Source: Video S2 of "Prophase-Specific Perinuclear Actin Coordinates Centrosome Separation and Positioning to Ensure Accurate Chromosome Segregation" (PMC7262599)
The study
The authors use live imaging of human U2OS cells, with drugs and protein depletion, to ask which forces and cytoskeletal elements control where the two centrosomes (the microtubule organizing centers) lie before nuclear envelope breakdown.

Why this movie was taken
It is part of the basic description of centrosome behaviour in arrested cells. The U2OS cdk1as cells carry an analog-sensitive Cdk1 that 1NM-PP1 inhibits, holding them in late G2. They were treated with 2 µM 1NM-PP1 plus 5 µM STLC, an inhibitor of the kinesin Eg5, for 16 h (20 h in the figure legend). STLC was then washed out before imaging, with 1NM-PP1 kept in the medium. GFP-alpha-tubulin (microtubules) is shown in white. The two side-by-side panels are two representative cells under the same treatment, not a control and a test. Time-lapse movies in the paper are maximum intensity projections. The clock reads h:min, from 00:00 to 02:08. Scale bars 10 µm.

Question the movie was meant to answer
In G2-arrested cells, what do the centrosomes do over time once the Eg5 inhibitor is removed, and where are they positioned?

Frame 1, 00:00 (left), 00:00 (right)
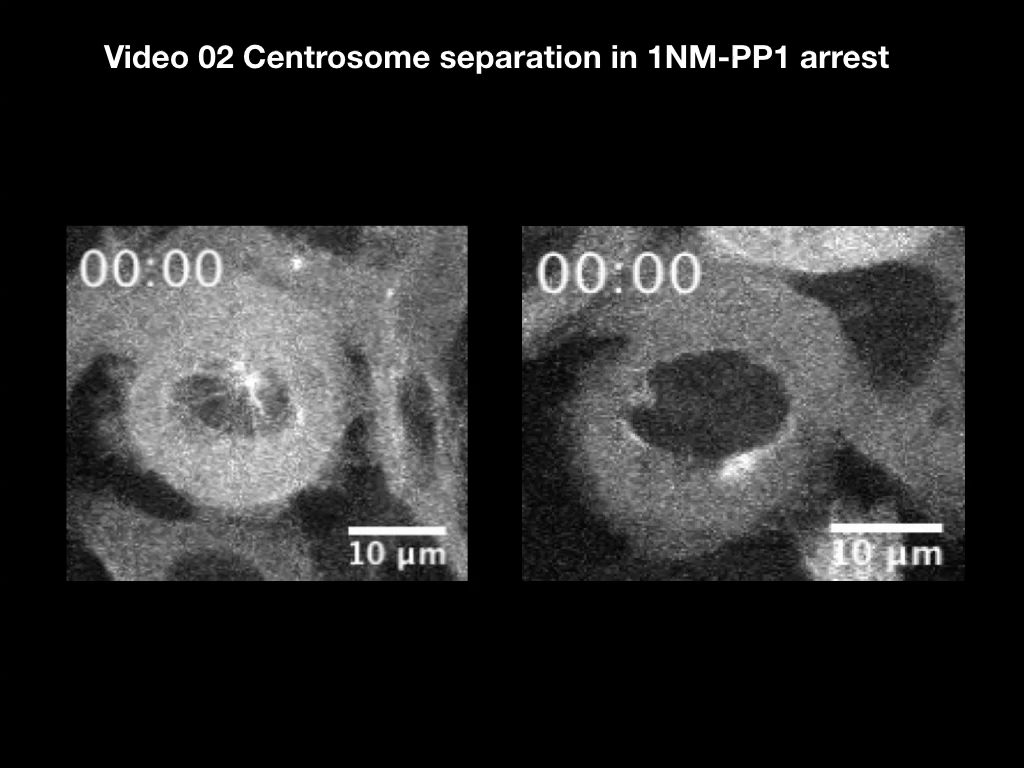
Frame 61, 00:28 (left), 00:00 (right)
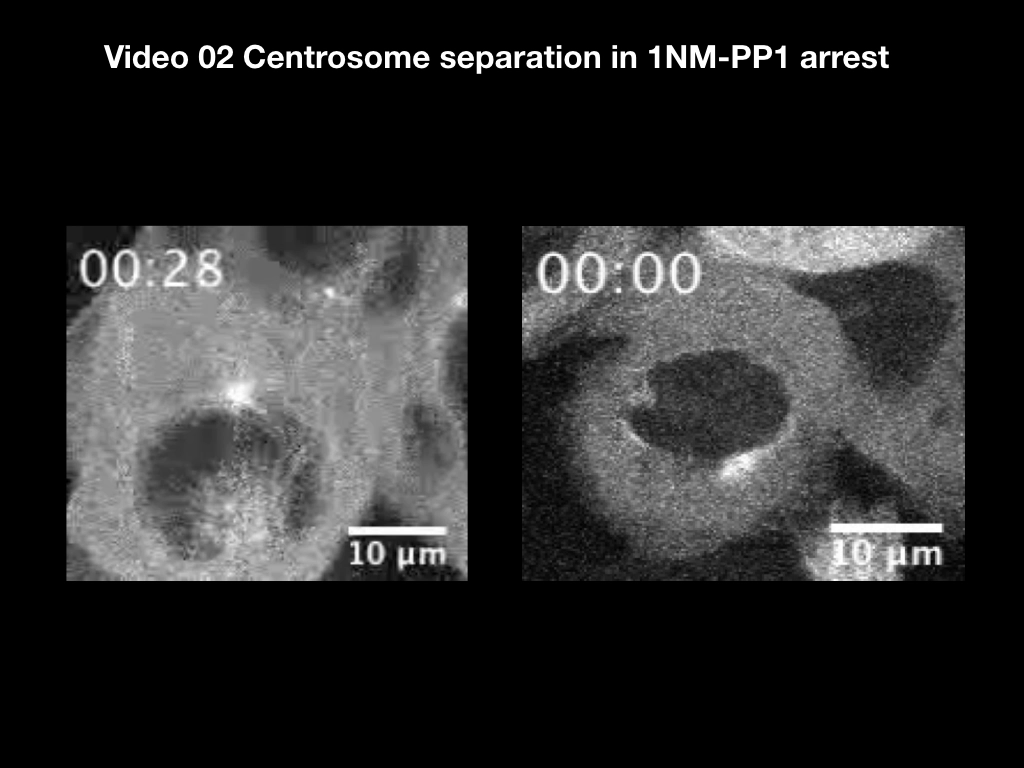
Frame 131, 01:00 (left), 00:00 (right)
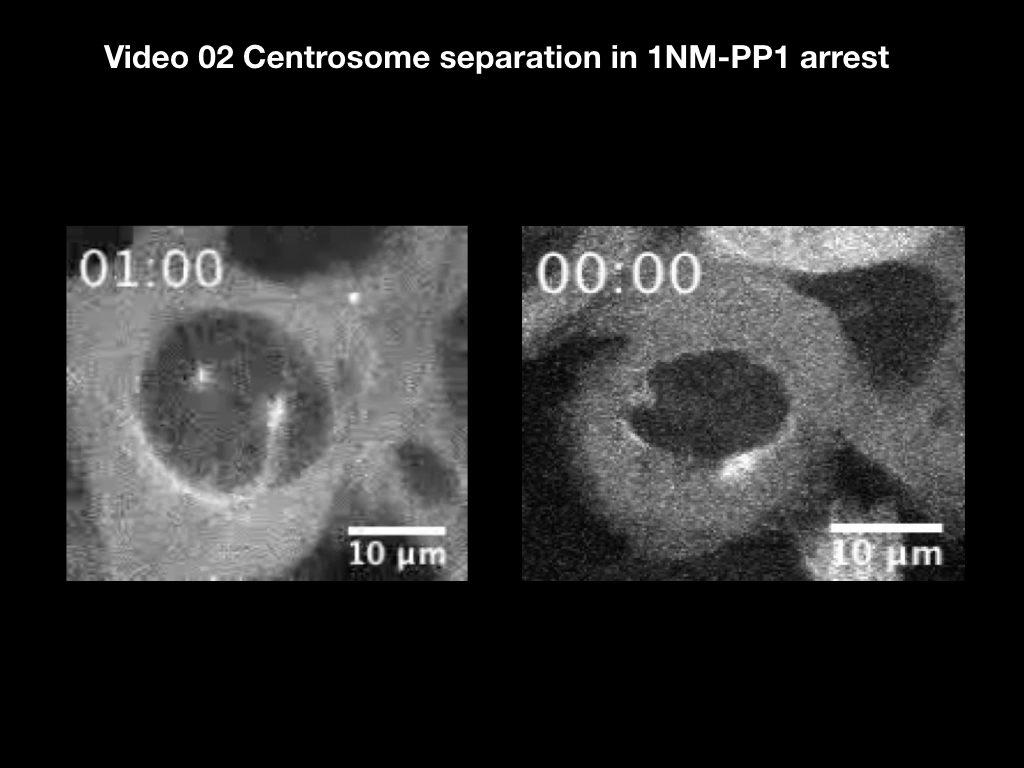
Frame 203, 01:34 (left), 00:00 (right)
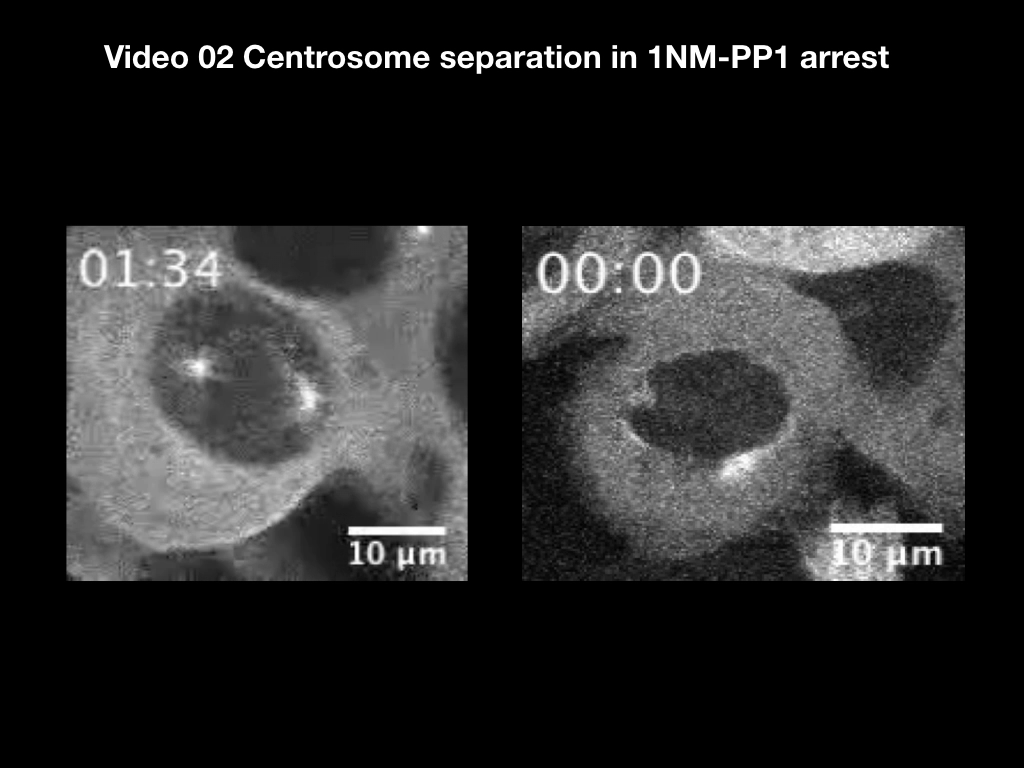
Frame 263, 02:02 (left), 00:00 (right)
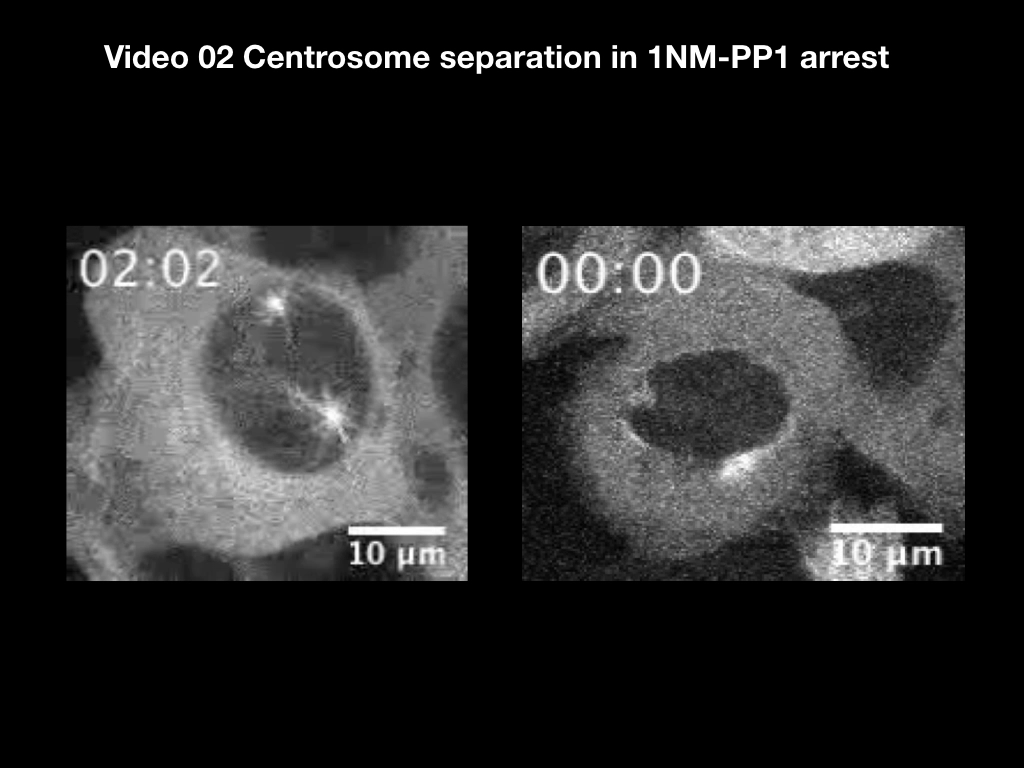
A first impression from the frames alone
The nucleus appears to move under an almost stationary centrosome pair while the pair splits. Seen: the single focus keeps nearly the same position from about 00:06 to 00:36. From 00:36 to 00:58 the midpoint of the separating pair shifts by only about 1 µm (rough estimate by eye). Over the same time the centre of the nuclear outline moves about 7–8 µm toward and then under the pair, after lying away from it at 00:20–00:36. The change from rim to nuclear face is therefore mostly nuclear motion, not centrosomes climbing onto the nucleus. Established: dynein on the envelope walks toward microtubule minus ends, so it can draw a nucleus toward its centrosomes. Inference: splitting one aster into two may rebalance envelope pulling and re-centre the nucleus between them. The notes treat nuclear motion as background, but it may be a coupled half of the event. Nuclear rounding and a focus change could mimic part of the shift.

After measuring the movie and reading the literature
One nucleus slides beneath its separating centrosomes
In 1 of 3 G2-arrested human cells followed after the same drug washout, the nucleus moved about 8 µm in 22 minutes until it lay centred over its separating centrosome pair, whose midpoint moved far less; the other two cells did not repeat this and the cause is untested.

In 1 of 3 washout cells the nucleus did most of the moving; the other two did not repeat it, and nothing here tests why.

The cell starts round and spreads, and by 00:28 its nucleus lies to one side of a single aster. From 00:36 to 00:58 the nuclear centroid travels 8.3 µm toward the aster while the midpoint of the splitting pair shifts 1.1 µm. Their offset falls from 8.2 to 1.1 µm as spacing grows from 2.0 to 8.2 µm. Both nuclear edges move 8-9 µm the same way at nearly constant area, so growth or focus is not the main cause. Two neighbour landmarks do not share the motion. They disagree with each other, however, and correcting by either raises midpoint motion to about 3 µm, against 8-10 µm for the nucleus. 'Almost stationary' is thus too strong; 'mostly nuclear' stands. Each centrosome moves 3-4 µm as they part, and after 00:58 midpoint and nucleus travel on together.

The proposed coupling between splitting and re-centring is not supported. Both begin together within 2 min sampling. In the right-hand cell the pair is nearly concentric at 00:20 and the offset rises, about 0.7 to 2.3 µm, during separation. In the Video S4 control the offset rises to about 4.3 µm before falling unevenly, and nucleus and midpoint move about 4.2 and 4.9 µm together. Under STLC, joined pairs mostly lie near the nuclear centroid without separation (Fig 4C), though with outliers, and in Video S6 the close pair visits one side of the nucleus.

I favour recovery of a nucleus displaced during re-spreading, in parallel with Eg5-driven splitting, at about 50%. Carriage by cell-body movement remains a serious rival because the outline leaves the crop. Envelope dynein is a literature-based guess.

The paper reports the symmetrical end state and plots midpoint-to-nuclear-centroid distance (Fig 3L). Fig 1B shows this cell in crops that keep the nucleus central, hiding its travel. Figs 2, 5, 6 and 7 were not opened. The nearest paper opened, PMC2850381, already shows motor-driven transport of the nucleus relative to centrosomes in G2 U2OS cells, mainly as escape after dynein loss. What is left is one example of approach during splitting. Deciding it needs several off-centre cells, fiducials, a 3D nuclear marker, STLC kept on, and BICD2 or dynein depletion.

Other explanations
1. Splitting re-centres the nucleus (first reader), about 15%. For: the two coincide in this cell. Against: no lag resolved; in the right cell the offset rises as the pair separates; in S4 control it rises from about 3.5 to 4.3 µm in early separation, then falls unevenly to 1.7-3.2 µm.
2. Cell-body migration or rear retraction carries the nucleus, about 30%. For: cell shape changes and the lower edge re-enters the field by about 01:00-01:20; nucleus and midpoint travel together after 00:58; S4 shows the same common travel. Against: much nuclear motion precedes visible retraction, and the nucleus stops centred on the pair. The outline leaves the crop, so not excluded.
3. Artefact (drift, moved crop, focus, flattening), about 5%: neighbours do not share the motion and both edges translate. Tilt or flattening in z could add some of the shift; size unknown in a projection.

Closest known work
PMC2850381 (Splinter 2010; passages opened), nearest. Same: U2OS/HeLa G2 cells; nuclear and centrosome displacement measured separately; nucleus transported by dynein and kinesin-1 through BICD2. Differs: the large motion measured is escape of the nucleus after dynein depletion (about 160 nm/min), and it found no evidence that actin is directly involved. Left as new: one example of an approach to a splitting pair after STLC washout.
PMC10791920 (passages opened): prophase centrosome positioning in RPE-1, 3D; uses centrosome-nucleus angles and cites nuclear rotation; no translation under a pair in the passages read.
PMC7262599 (source, passages opened): centred end state.
Abstracts only, not opened: PMC10140047 (BICD2 phosphorylation and G2 centrosome separation), PMC7362644 (nucleus follows centrosome in migrating neurons), PMC10022797 (BICD2/RanBP2 dynein in radial glial nuclear migration).

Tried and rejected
Stage drift or moved crop: rejected as the main cause. Nuclear growth or focus: rejected as the main cause. Nuclear rotation: no strong turn of the two dark lobes at 00:42-00:50, by eye. Generality: tested in two cells and not supported. Splitting-before-motion order: unresolved. Tracking failures not used: second spot before 00:36 (haze), S4 frames 308-336 (wrong peaks). Scales for the right cell (about 11.1 px/µm) and S4 (about 9.7 px/µm, bar taken as 10 µm from the legend) were read by eye from checks. Literature searches match titles and abstracts only.

